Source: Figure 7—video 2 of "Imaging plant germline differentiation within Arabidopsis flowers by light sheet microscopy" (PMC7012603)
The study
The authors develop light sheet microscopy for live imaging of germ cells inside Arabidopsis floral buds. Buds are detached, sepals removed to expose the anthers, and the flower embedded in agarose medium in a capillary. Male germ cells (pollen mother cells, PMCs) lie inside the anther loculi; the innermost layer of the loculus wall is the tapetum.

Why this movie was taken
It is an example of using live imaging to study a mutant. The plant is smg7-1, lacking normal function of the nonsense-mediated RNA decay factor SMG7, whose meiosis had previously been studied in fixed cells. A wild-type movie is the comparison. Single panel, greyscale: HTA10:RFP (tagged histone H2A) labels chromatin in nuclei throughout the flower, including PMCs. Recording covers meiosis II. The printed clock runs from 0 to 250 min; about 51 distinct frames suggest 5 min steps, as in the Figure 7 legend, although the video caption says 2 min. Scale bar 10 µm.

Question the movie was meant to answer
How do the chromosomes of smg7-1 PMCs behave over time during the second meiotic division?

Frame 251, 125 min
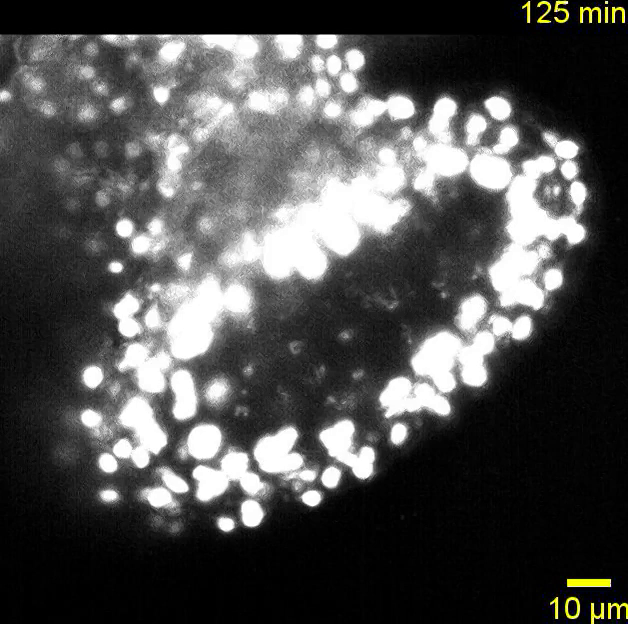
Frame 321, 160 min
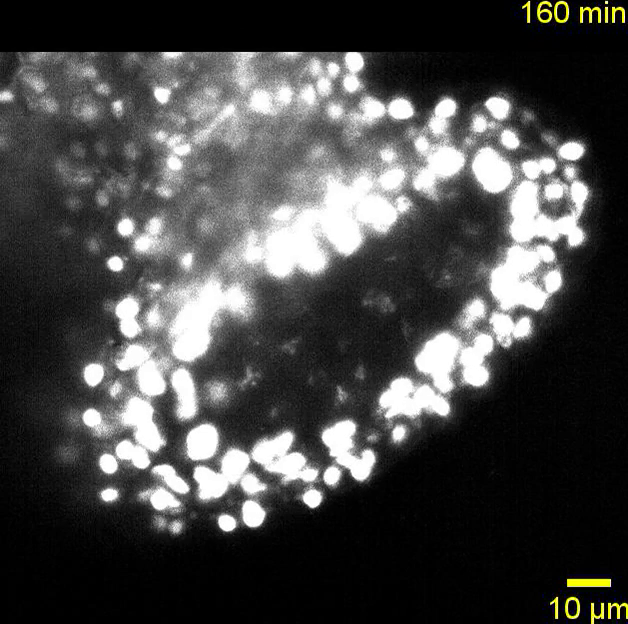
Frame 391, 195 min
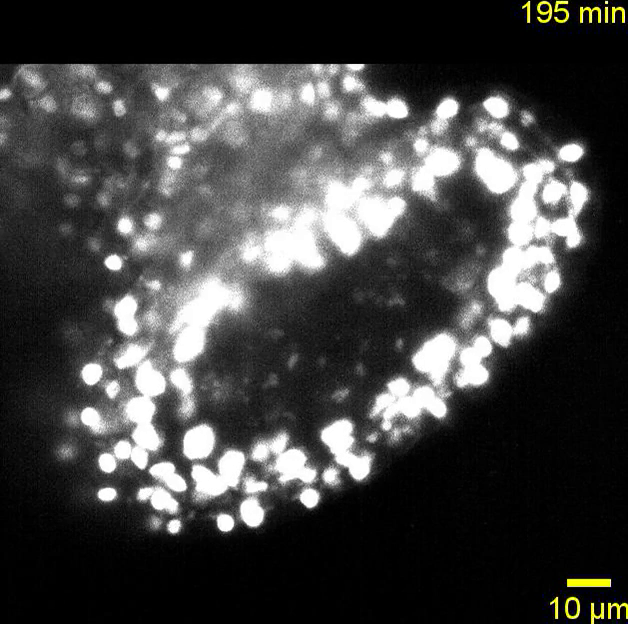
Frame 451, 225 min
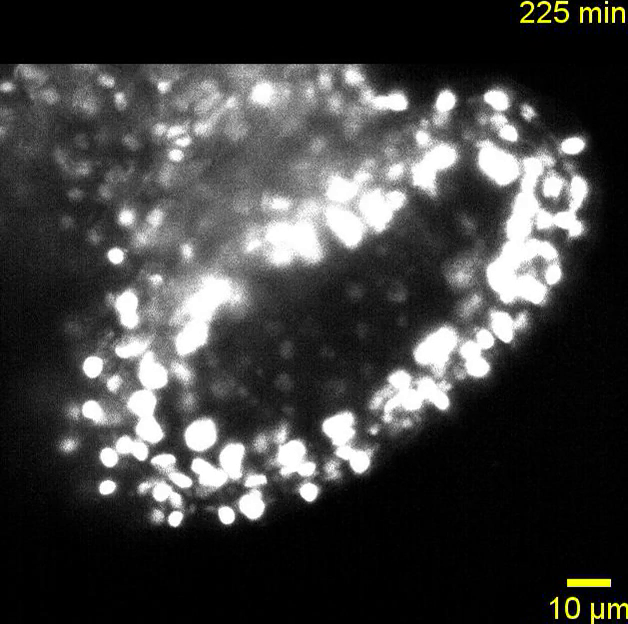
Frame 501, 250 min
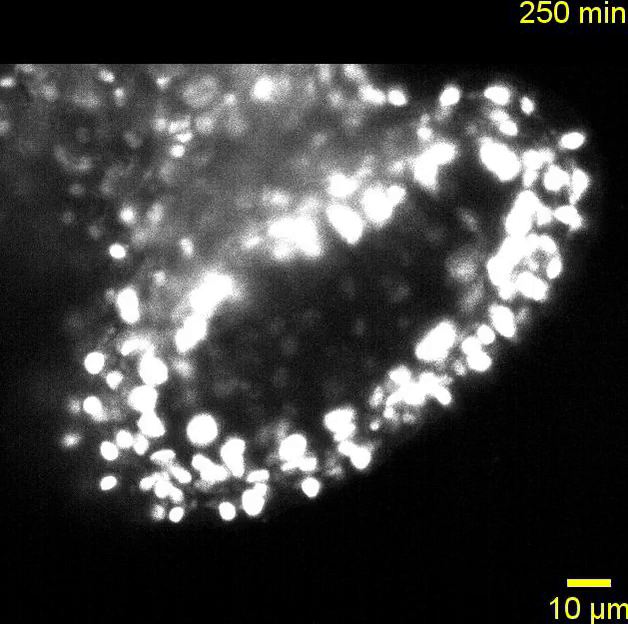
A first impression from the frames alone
Possible second segregation cycle about 125 min after anaphase II, without visible nuclei between. Clusters at 165-170 min open into grains from about 175 min, one shows about five dots at 185 min, and more numerous compact 2-3 µm bodies are present by 190-195 min. The order of cluster, separate dots, compact products and rounding resembles the first sequence at 35-75 min, but is weaker and not cleanly paired. Published smg7-6 work shows repeated spindle cycles after meiosis II. By inference, an oscillating CDK activity may be running here without full exit between peaks.

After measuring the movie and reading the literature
Scattered mutant chromosomes regroup, reopen, then become nuclei
In one anther chamber of a mutant whose pollen mother cells are described as stuck late in meiosis, scattered chromosomes gathered into clusters again; five of the seven clusters that could be followed opened out a second time and the chromatin then formed rounded, nucleus-like bodies, but only one cluster clearly gave two bodies, so a real extra division is not proven.

A second division is not established here. No spindle marker, full stack or CDK reporter exists in this video, and the one division test I could run came out mostly against it: in a fixed window 5 of 6 clusters lose over 60% of their signal within one step at anaphase II, but at the second event only one of the followed clusters loses that much, and over two steps. What follows is one smg7-1 loculus.

Clusters split at 60-65 min, with bodies rising from about 8 to 18. The products stay compact for about 10 min and break into scattered, condensed dots by 85 min. The paper calls this arrest in irregular anaphase II, and its figure row stops there.

The movie continues. Crowding of the 20 brightest spots, relative to random, is 4.1 in the first clusters, 1.9 at 80-110 min, 3.3 at 145-165 min and 1.1 at 190-210 min. The effect is weaker with 30 spots, and the loculus halves are out of phase. Of 17 bodies at 165 min, seven clusters can be judged. Five open into dots at 170-185 min, three of these visibly close again, and one other cluster clearly ends as two bodies. The best example is tight at 170, shows about five dots at 185, is compact at 195 and then rounds and dims. Wild-type anaphase and telophase II show the same order. Body number rises by 22-40%, not twofold. Drift, noise and total chromatin signal are steady, although some bodies do leave the slab.

I favour an incomplete extra attempt followed by exit, at about 55%. Simple aggregation on exit, at about a third, is the main rival. Chromatids without sisters would not be expected to halve evenly, but that is inference. CDK oscillation is untested.

The kind is known. smg7-6 cells make up to four extra spindle cycles with decondensation between them, and the source reports anaphase III in video 3, which I could see. What remains new is narrow: in this loculus chromosomes regroup without visible nuclei between, reopen, and finally round up in cells described as arrested. Video 3 ends while chromosomes are scattered, and wild type ends about 60 min after anaphase II, so neither is a full test. HTA10:RFP with tubulin in smg7-1, in full stacks at 140-210 min, would decide.

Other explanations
1. One long arrest followed by exit, in which scattered chromosomes aggregate where they lie, with loose clusters fluctuating on the way (33%). For: rows 1, 3 and 11 end as one body each; most windows lose little signal; body number rises only modestly. Against: clusters already tight at 155-170 min open before final compaction in 5 of 7, and spacing becomes even, not more clustered, by 190-210 min.
2. Sampling of a partial projection, bodies moving in or out of the slab (10% as main cause). For: row 6 fades at 175 min and faint bodies appear at 190; a wall nucleus at left blurs from about 180 min. Against: summed chromatin excess stays within 95-121 from 170 to 210 min, with noise, sharpness and drift steady; dots appear inside a tracked cluster. It may explain part of the 22-40% rise.
3. Photodamage or dying cells (2%). Long exposure makes it possible, and no unexposed control is shown. Against: ordered tightening, opening and rounding.
4. Splice or repeated frames: excluded.

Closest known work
Nearest: PMC8509889 (opened). smg7-6 PMCs make up to four extra cycles of spindle assembly/disassembly and chromatin condensation/decondensation after meiosis II, then polyads; about 32 min precede meiosis III, later intervals are longer. Same: pathway and repeated attempts. Differs: hypomorphic allele, tubulin imaging, decondensation between. Left as new: in one smg7-1 loculus, regrouping without visible nuclei between, reopening, and late rounding of cells described as arrested.
PMC7012603 (source, opened): anaphase III in smg7-1 after brief telophase II (video 3); this movie described as arrest.
PMC6232500 (opened, passages): smg7-1 and smg7-7 described as anaphase II arrest, fixed cells.
PMC3406007 (opened, passages): tdm and non-destructible TAM make an aberrant third division, then telophase III with e.g. seven nuclei; other genes, fixed cells.
PMC13284301 (opened, passages): SMG7, eIF4A and TDM1 in meiotic exit; no such chromosome sequence in the passages read.
PMC4752240 (not opened; abstract): TDM1 binds the APC/C and sets division number.

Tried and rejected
Threshold spot counts with a changing mask were noisy, so I used a frozen mask and a brightest-N test. Single-linkage group counts, coarse/fine power and field-wide object radius did not separate the phases. A doubling of bodies was sought and not found. A one-step signal loss like that of anaphase II was sought and not found in rows 1 or 3. Automatic fine-spot counts per cluster did not resolve the openings well (at most 3 dots for row 3 where about five are visible), so the 5 of 7 count rests on inspection. My earlier statement that the changes were near-synchronous was dropped. Drift and splicing were excluded.

